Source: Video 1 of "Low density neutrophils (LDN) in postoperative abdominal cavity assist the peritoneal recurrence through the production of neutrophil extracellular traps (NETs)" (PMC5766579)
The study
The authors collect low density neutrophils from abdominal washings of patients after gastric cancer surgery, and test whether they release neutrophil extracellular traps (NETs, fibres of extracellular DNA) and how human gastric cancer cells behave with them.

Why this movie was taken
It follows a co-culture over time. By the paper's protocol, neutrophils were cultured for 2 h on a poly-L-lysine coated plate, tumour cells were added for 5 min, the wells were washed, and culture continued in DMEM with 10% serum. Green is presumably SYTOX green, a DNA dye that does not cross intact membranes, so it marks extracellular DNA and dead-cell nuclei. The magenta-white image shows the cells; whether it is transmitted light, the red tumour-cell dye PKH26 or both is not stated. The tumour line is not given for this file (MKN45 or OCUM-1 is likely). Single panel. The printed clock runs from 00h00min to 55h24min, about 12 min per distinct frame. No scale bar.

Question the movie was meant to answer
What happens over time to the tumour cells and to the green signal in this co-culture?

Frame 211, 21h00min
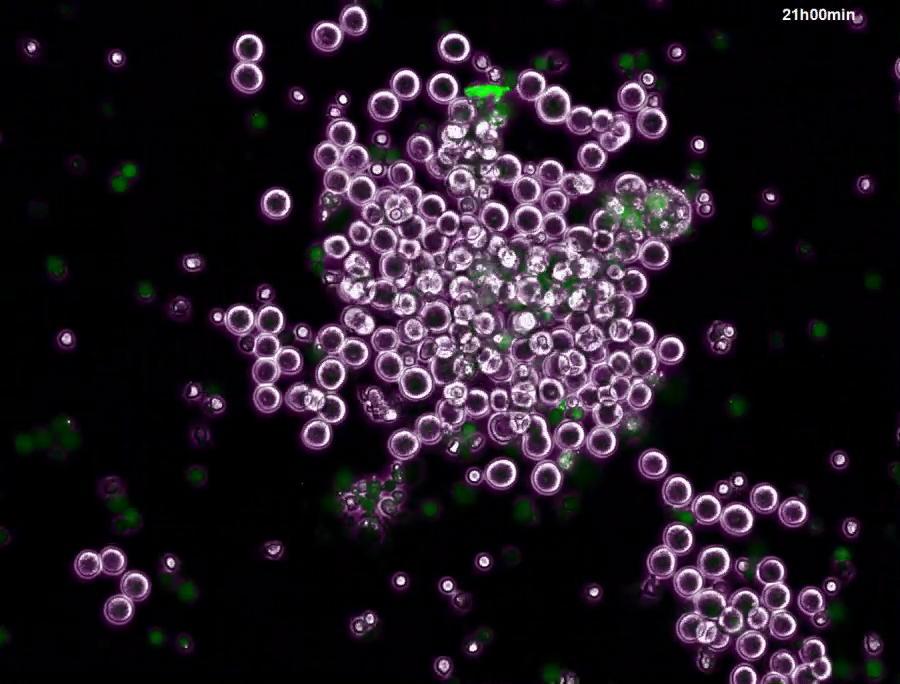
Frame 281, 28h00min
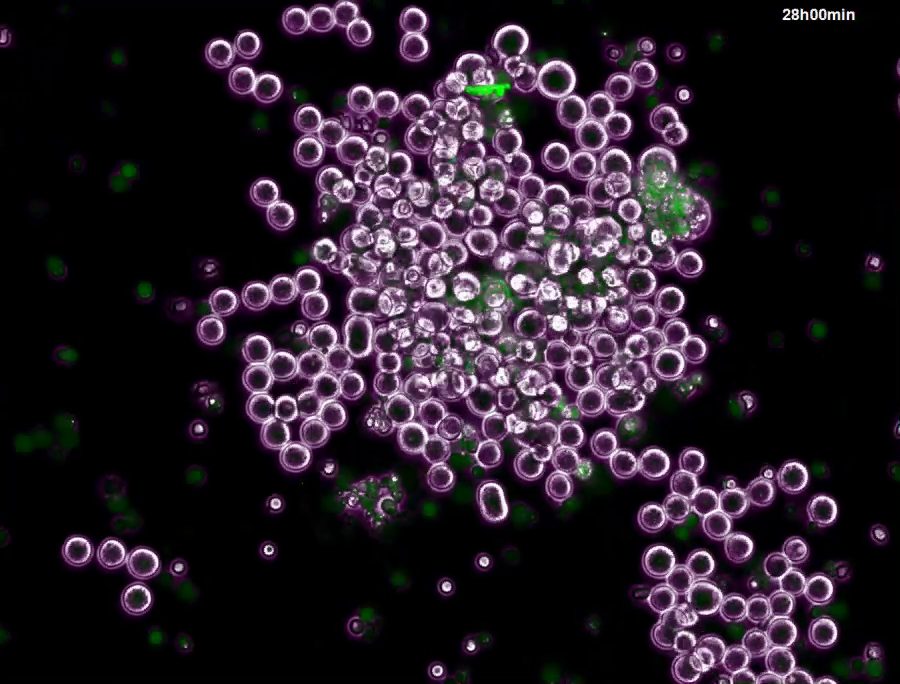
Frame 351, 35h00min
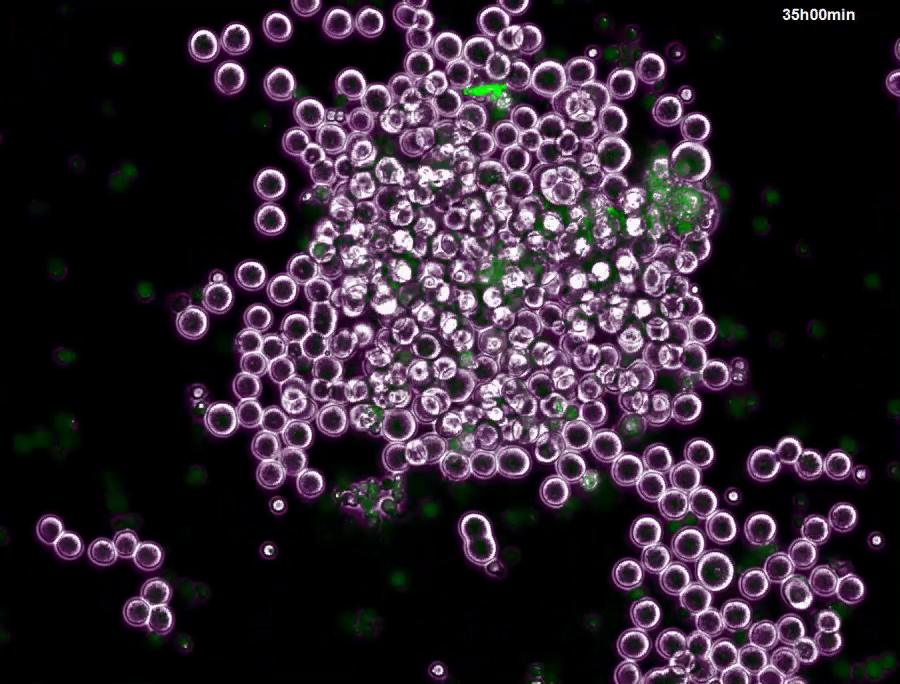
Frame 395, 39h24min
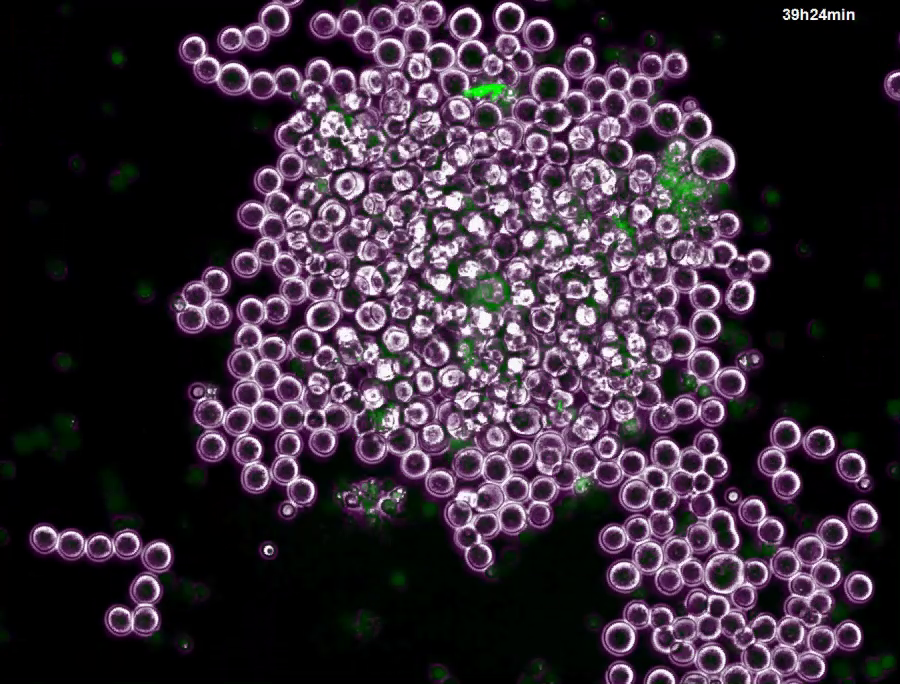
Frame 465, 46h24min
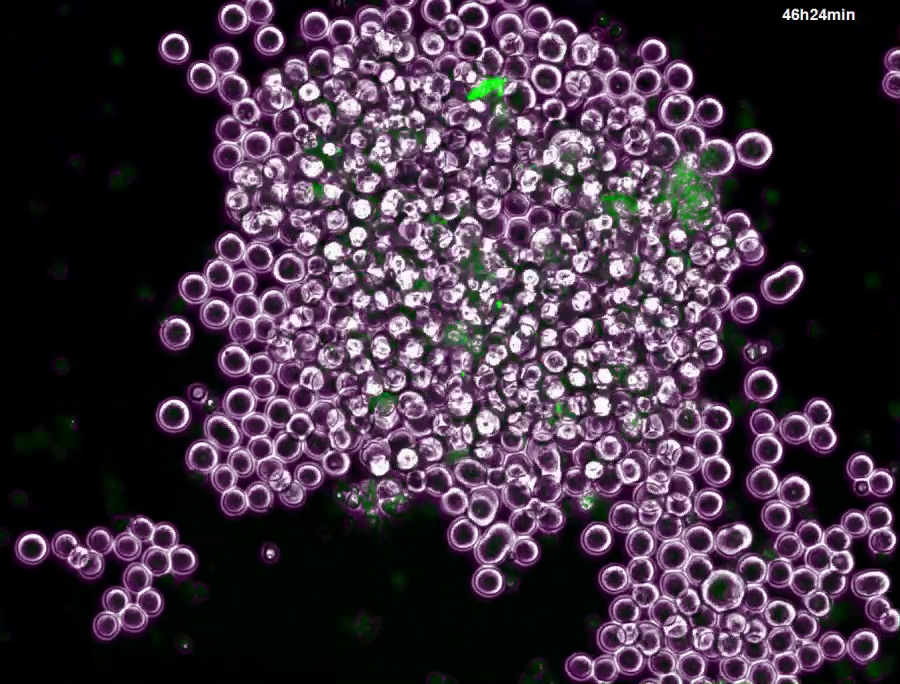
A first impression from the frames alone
Two daughters merge into one smooth outline for hours, part again, then both divide on schedule. Seen: one cell divides at about 23.5 h. The touching daughters blend into a dumbbell and then a capsule by 25.7 h, and shorten to a nearly round oval at about 33.4 h. A waist returns at 34 h, two lobes are clear at 35 h, and both cells divide at about 37.8 and 38.5 h. Inference: the late parting is not an ordinary second mitosis, because each half divides only about 3 to 4 h later, while the interval from 23.5 h to these divisions matches the normal cycle of about 15 h. Candidates are furrow regression followed by splitting of a binucleate cell without mitosis, daughters joined by an open bridge, or a pair pressed together so tightly that no border shows. The first two would let a failed division be repaired within the same cycle.

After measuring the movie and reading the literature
Sister cells lose their border, then part
After dividing, two stomach-cancer sister cells showed no visible border for about 9 hours, then became two outlines again and each divided on time; tight clinging of two whole cells, tipped on end when they looked nearly round, explains this better than an undone division, but no membrane marker was used to test it.

Not testable here: whether the seamless body holds one cytoplasm or two. There is no membrane or nuclear marker and no depth stack. The one pixel test available, a second disc inside the target while nearly round, found none.

The reader's sequence itself is real, in one pair. An isolated MKN45 cell below the main cluster divides at about 23.5 h. Its daughters first meet at a bright groove, which then disappears. The border signal falls from 184 to zero and stays near zero in 8 of 8 in-plane frames measured until about 34 h, when a waist and two lobes return. In the same movie, 37 of 37 ordinary contacts detected were at 150 or more. Each lobe then divides, 14.3 and 15 h after the first division, and I saw no mitosis at the parting.

The nearly round view is probably not fusion into a ball. At frames 268 and 333 the outline covers only 0.65 and 0.69 of the area that even a sphere of the expected volume would cover. Single cells measured the same way vary only between 0.91 and 1.07 of trend (two tracks). The body must be tall, so I infer that it tips on end; depth was not measured.

Two comparison pairs support two complete cells. At (795,590) daughters stay distinct for about four hours after division, lose their border, look like one disc, then show as two overlapping discs. At (353,333) overlapping rings follow a seamless stage, in a crowded area. So 2 of 3 followed seamless pairs reveal two discs; the target is the exception. Against the idea that it is general, 2 of 2 lower-left sister pairs kept bright borders for hours. A capsule at (778,295) became one clean large disc before elongating and splitting, which I cannot resolve.

I favour sister-doublet compaction at about 70%. Adhesion as its cause is untested: cadherins can expand contacts (PMC3722483), but MKN45 is reported as poorly cohesive with aberrant, membranous E-cadherin (PMC2362351). Repair of a failed division, about 12%, remains open. The nearest known case is detached fibroblasts that part late without mitosis, after re-adhesion and traction (PMC6702736, PMC5823655).

The source text passages, Figs 2, 3 and 4 and the supplement do not report it. Videos 2 and 3 gave no clear case in a coarse search. What is left as new is one time course. Photoactivating a dye in one half at the capsule stage would decide.

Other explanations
1) Furrow regression to a binucleate cell, later splitting without mitosis: about 12%. For: seamless capsule, no visible mitosis, no second disc in the target, (778,295) looking like one large cell. Against: outline 0.65-0.69 of the sphere minimum needs an elongated body, not a relaxed ball; the comparison pair merges 4 h after clear separation.
2) Sisters joined by an open or delayed bridge, pressed together: about 12%. For: they are sisters; known in detached fibroblasts. Against: not required for the seam loss. Cannot be excluded and can coexist with compaction.
3) Cell-cell fusion then fission: about 2%.
4) Ordinary mitosis at 33-35 h: about 2%; no division figure seen and both halves divide 3-4 h later.
5) Pure focus or halo artefact: about 2% for the border loss, as 37 of 37 detected neighbour contacts stay bright.

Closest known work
Nearest: PMC6702736 (passages opened). Detached BJ fibroblasts stall late in cytokinesis, septin resists regression, and sisters later part without new mitosis by cytofission after re-adhesion; some become binucleate. Differs: needs re-plating on fibronectin and traction; bridge shown by staining; Ras-transformed cells complete division in suspension.
PMC5823655 (passages opened): tension breaks the bridge after re-adhesion; cells on poly-L-lysine made no tension and did not divide.
PMC3722483 (passages opened): cadherins expand contacts by adhesion and lower cortex tension; review, no MKN45 sisters.
PMC2362351 (passages opened): MKN45 has aberrant but membranous E-cadherin and poor cell-cell contact; the latter counts against strong adhesion.
PMC7132200 (passages opened): Drosophila wing cells downregulate junctions at mitosis and re-form them after cytokinesis; it also notes some cultured mammalian cells keep theirs.
Left as new: only the described time course in an MKN45 pair (border loss, tipping, re-parting, on-time division), a new instance of known doublet behaviour.

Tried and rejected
First threshold tracking lost the object by joining it to a neutrophil and neighbours; guided tracking has gaps at about 244-262, covered for the seam by a check. Revolved volume as true volume was rejected because it swings about two-fold within hours. The scan of Videos 2 and 3 gave mostly spread or edge cells, so absence there is weak. Several shape-detected capsules were dividing, overlapping or edge cells and were not counted. 2 of 4 control tracks failed. (778,295) was not counted: origin not traced.

